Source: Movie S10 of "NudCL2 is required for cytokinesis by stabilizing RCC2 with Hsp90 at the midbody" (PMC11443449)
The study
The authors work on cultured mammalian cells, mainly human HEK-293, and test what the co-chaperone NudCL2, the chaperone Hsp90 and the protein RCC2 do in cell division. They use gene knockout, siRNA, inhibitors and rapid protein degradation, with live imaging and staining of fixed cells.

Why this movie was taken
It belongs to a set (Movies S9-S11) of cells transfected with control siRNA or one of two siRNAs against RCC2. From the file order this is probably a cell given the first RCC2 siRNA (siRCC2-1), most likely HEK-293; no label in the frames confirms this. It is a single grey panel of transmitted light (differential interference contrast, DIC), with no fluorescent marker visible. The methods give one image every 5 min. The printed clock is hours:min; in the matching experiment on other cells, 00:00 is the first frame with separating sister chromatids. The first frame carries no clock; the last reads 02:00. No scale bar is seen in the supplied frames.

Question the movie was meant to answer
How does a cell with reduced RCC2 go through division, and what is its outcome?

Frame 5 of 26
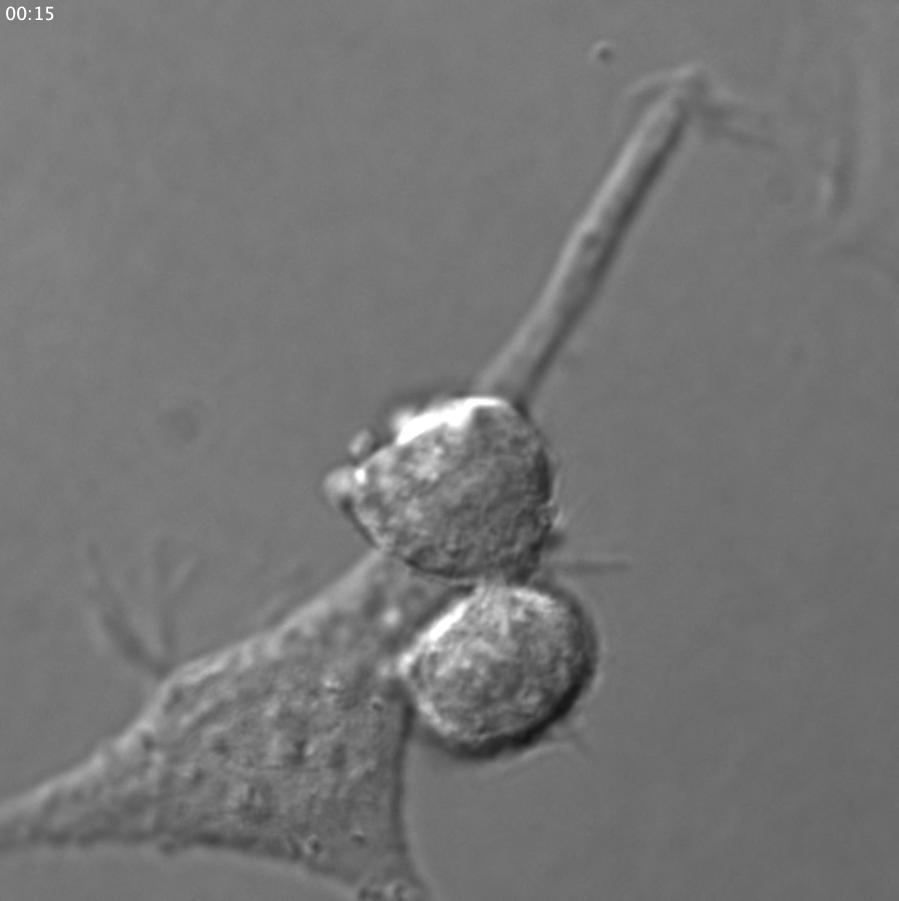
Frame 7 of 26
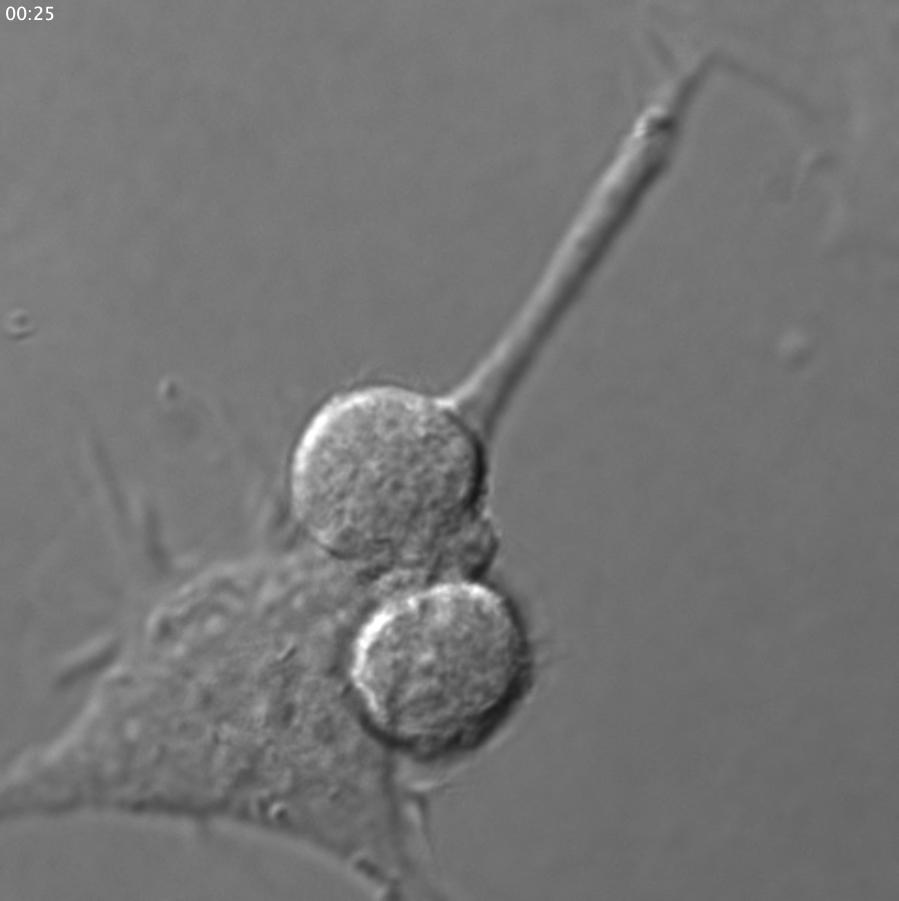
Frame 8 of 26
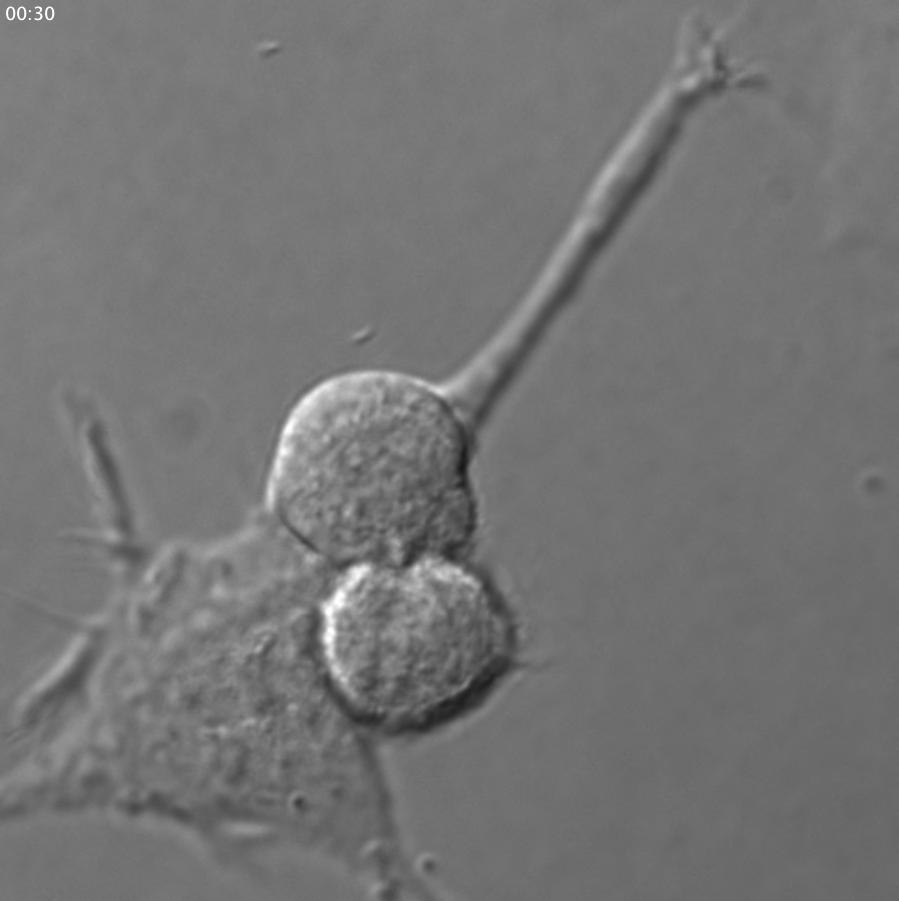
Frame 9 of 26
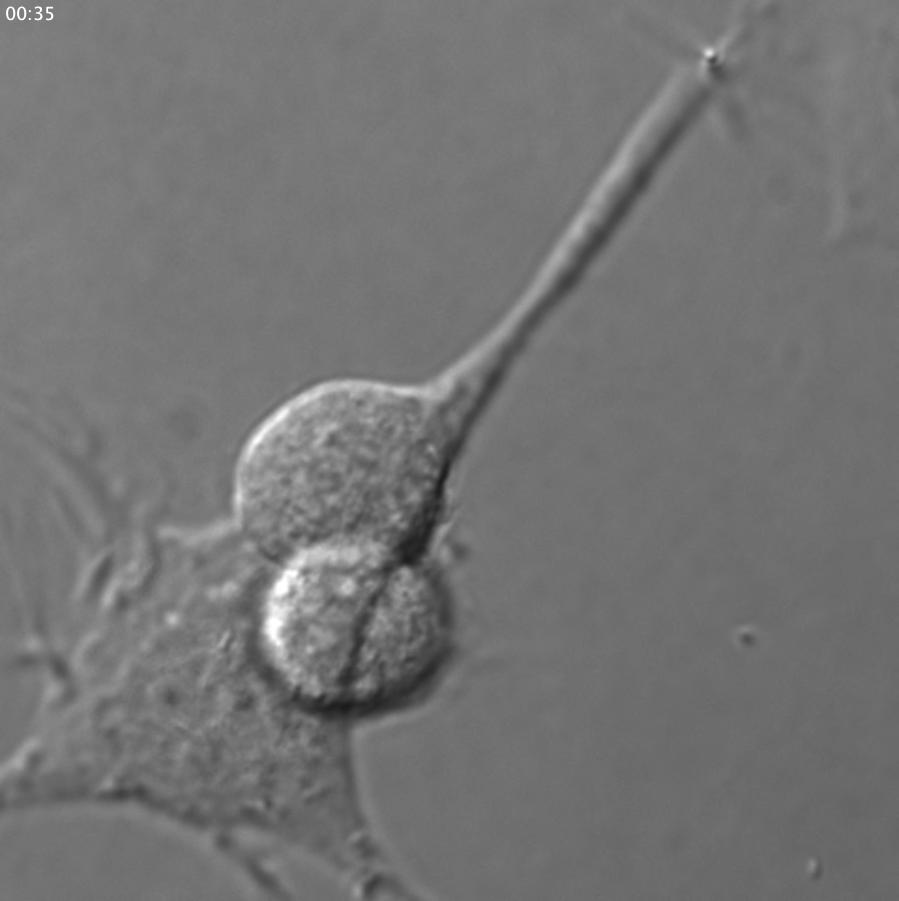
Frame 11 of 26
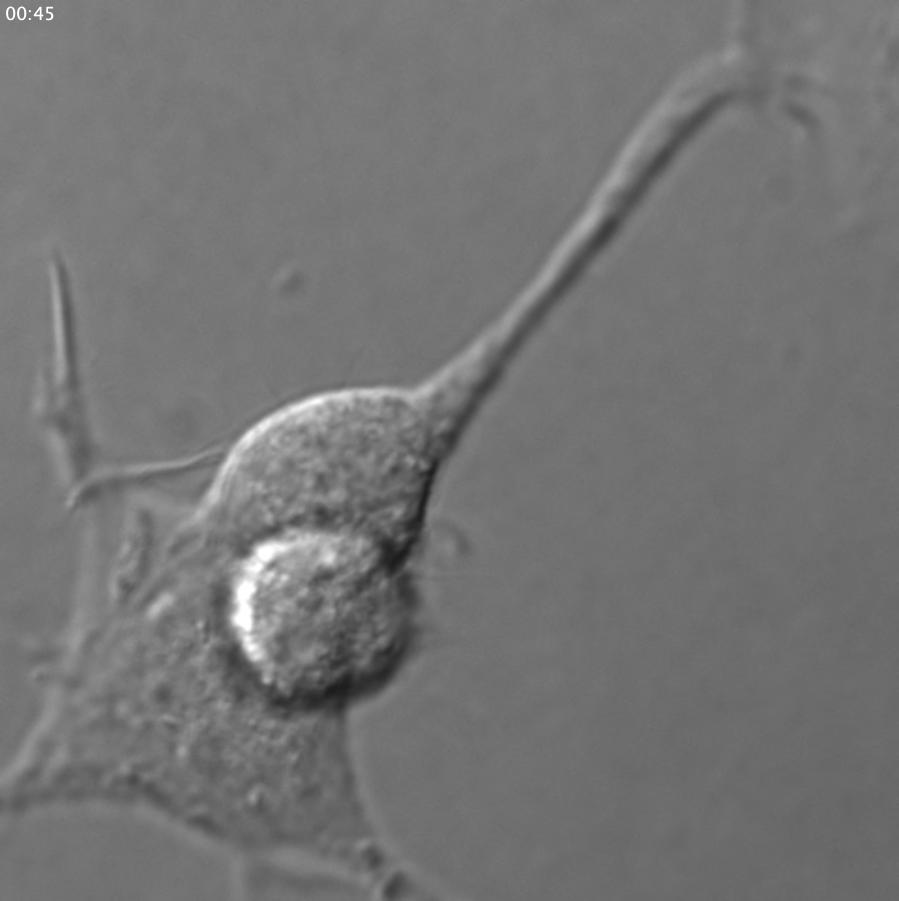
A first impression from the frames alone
Repeated protrusion at the former cleavage site, ending in the largest sheet made by the pair. Seen: a thin fibre projects from the waist at 00:15. A granular fold bulges there at 00:20-00:25, a ragged fringe and fine fibres occupy the same flank from about 00:40 to 00:50, fingers emerge at 01:05, and a broad ribbed sheet fills the site at 01:10-01:20. The lower daughter is still round at that stage. Known: daughters usually spread first at their poles, and Rac activity at the equator is normally held down by the centralspindlin subunit MgcRacGAP. RCC2 is reported to restrain Rac1 in fibroblasts (PMC4179493). Inference: if RCC2 is depleted, Rac may escape local suppression at the division plane, and protrusion there could weaken the ring or bridge before the boundary fades. The notes treat these protrusions as separate events. A simpler explanation is that this flank faces free substrate while the other faces the neighbour.

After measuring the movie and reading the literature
Protrusions beside the division cleft are ordinary
In one cell given siRNA against RCC2, thin fibres and later a broad thin sheet appear beside the division cleft, but both control cells in which this could be scored also protrude there, so the movie does not show that RCC2 loss frees Rac at the division site.

What cannot be tested comes first: no Rac or actin signal was recorded, each movie shows one cell, and the other mouth of this cleft lies over a neighbour. Cause, ownership and size differences therefore stay open.

The structures the first reader listed are mostly there. At 00:15 a thin fibre leaves the upper daughter just above the cleft mouth, 16 grey levels against about 1 in empty strips. A granular fold sits on the same flank at 00:20-00:25 and smooths away. Fine fibres persist from 00:40, and a broad thin sheet fills the site at 01:10-01:25 while the lower daughter is still round. The haze in frame 16 does not explain it.

Joining these into one activity is weaker. The fold is on a daughter that also blebs elsewhere. From about 00:45 one fibre tip stays at nearly the same place, so several 'repeats' look like one anchored fibre. The sheet runs from the base of a process that existed before division to an edge continuous with the neighbouring cell, so it cannot safely be called the pair's own. Fibres also leave the lower daughter's free side.

The deciding test is the controls: protrusion at the cleft or bridge is seen in 2 of 2 scorable control cells. In the control-siRNA cell (S9; identity from Fig. 6B) a fibre projects from the waist at 00:15, and filopodia and a ruffled sheet appear beside the bridge at 00:55-01:05. In the wild-type cell (S1), fibres touch the bridge and a veil spreads beside it at 00:35-00:50. The other siRCC2 cell (S11) has only small tufts and still merges.

Some evidence goes the other way. The large sheet is in 1 of 2 siRCC2 cells and 0 of 2 controls; a coarse area measure gives about 25% against 16% of squared cell diameter. The controls have a drawn-out bridge, not a closed cleft. The S9 fibre may be an old retraction fibre. The sheet also precedes the fading of the sisters' boundary.

I conclude, at about 0.75, that this is ordinary re-spreading onto free substrate along existing attachments (inference). The Rac idea is reasonable from RCC2-depleted fibroblasts and CYK4 mutants, where its interpretation is disputed, but this movie gives it no specific support. The paper's searched passages do not mention these protrusions, and its figure jumps from 00:50 to 02:00.

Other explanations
1. RCC2 loss releases Rac at the division plane and this weakens the bridge (about 0.05). For: RCC2-knockdown fibroblasts have active Rac1 in multiple protrusions (PMC4179493); loss of CYK4 GAP activity is reported to increase spreading at midzone and periphery, with late failure suppressed by Rac1 depletion (reviewed in PMC5627578); in S10 the sheet comes before the boundary fades (about 01:20-01:50, by eye). Against: 2 of 2 scorable controls protrude there; the other siRCC2 cell (S11) merges with only small tufts; the large sheet comes about an hour after ingression and withdraws by 01:30. Untested: Rac activity.
2. General increase in protrusion or change in spreading after RCC2 loss, not specific to the cleft (about 0.12). For: known RCC2-Rac1 biology; larger sheet in S10. Against: S11 daughters stay round for over an hour, while control S9 is highly protrusive. n is too small to decide.
3. The sheet belongs wholly to the neighbour (about 0.25; overlaps with the main explanation). For: its lower edge is continuous with the neighbour's. Against: the upper edge joins the daughter's process, and the 00:15-00:25 structures sit on the upper daughter.
4. Focus or illumination artefact (under 0.02). Haze is confined to frame 16.

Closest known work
PMC4179493 (opened at passages), the nearest: RCC2 limits GEF activation of Rac1, and its knockdown gives Rac1 activity in multiple protrusions. Same: RCC2 loss and protrusion. Differs: migrating or spreading fibroblasts, a whole-cell effect.
PMC5627578 (opened at passages): reviews Bastos et al. 2012, where cells with inactive CYK4 GAP spread and adhere more at midzone and periphery, fail late, and are rescued by Rac1 depletion; it stresses that the Rac interpretation is disputed. Same: midzone spreading with late failure. Differs: CYK4, not RCC2.
PMC3432774 (Bastos 2012): tried, not in the open collection; known here only through the review.
PMC7705106 (not opened; search abstract only): Rac/Arp2/3 networks antagonise Rho during cleavage in echinoderms.
PMC11443449 (source, opened at passages): furrow regression after RCC2 loss; no account of protrusions found.
Left as new: only the description of one siRCC2-1 cell with a large sheet near the cleft; no new principle.

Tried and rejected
Automatic segmentation of body versus protrusions merged cells with neighbours and flagged background specks; not used. Automatic mitotic diameters also merged with neighbours; diameters were read by eye from frame 1. Wedge reach in S9 frames 7-10 follows the body edge, and S9 frames 12 and 15 and S1 frames 10-12 give low reach (0.10-0.15 and 0.27-0.32); taken at face value these would favour a larger S10 protrusion, and they are reported here for that reason. In S9 frame 15 the wedge starts at the bridge and misses ruffles that are visible beside it. The conclusion rests on visible structures and on fibre profiles against empty strips. S9 frames 8 and 9 are identical (difference 0.00); the compared frames are unaffected. Literature searches found no report of RCC2-dependent protrusion at the cleavage plane, and none describing cleft protrusion in normal cells was opened.

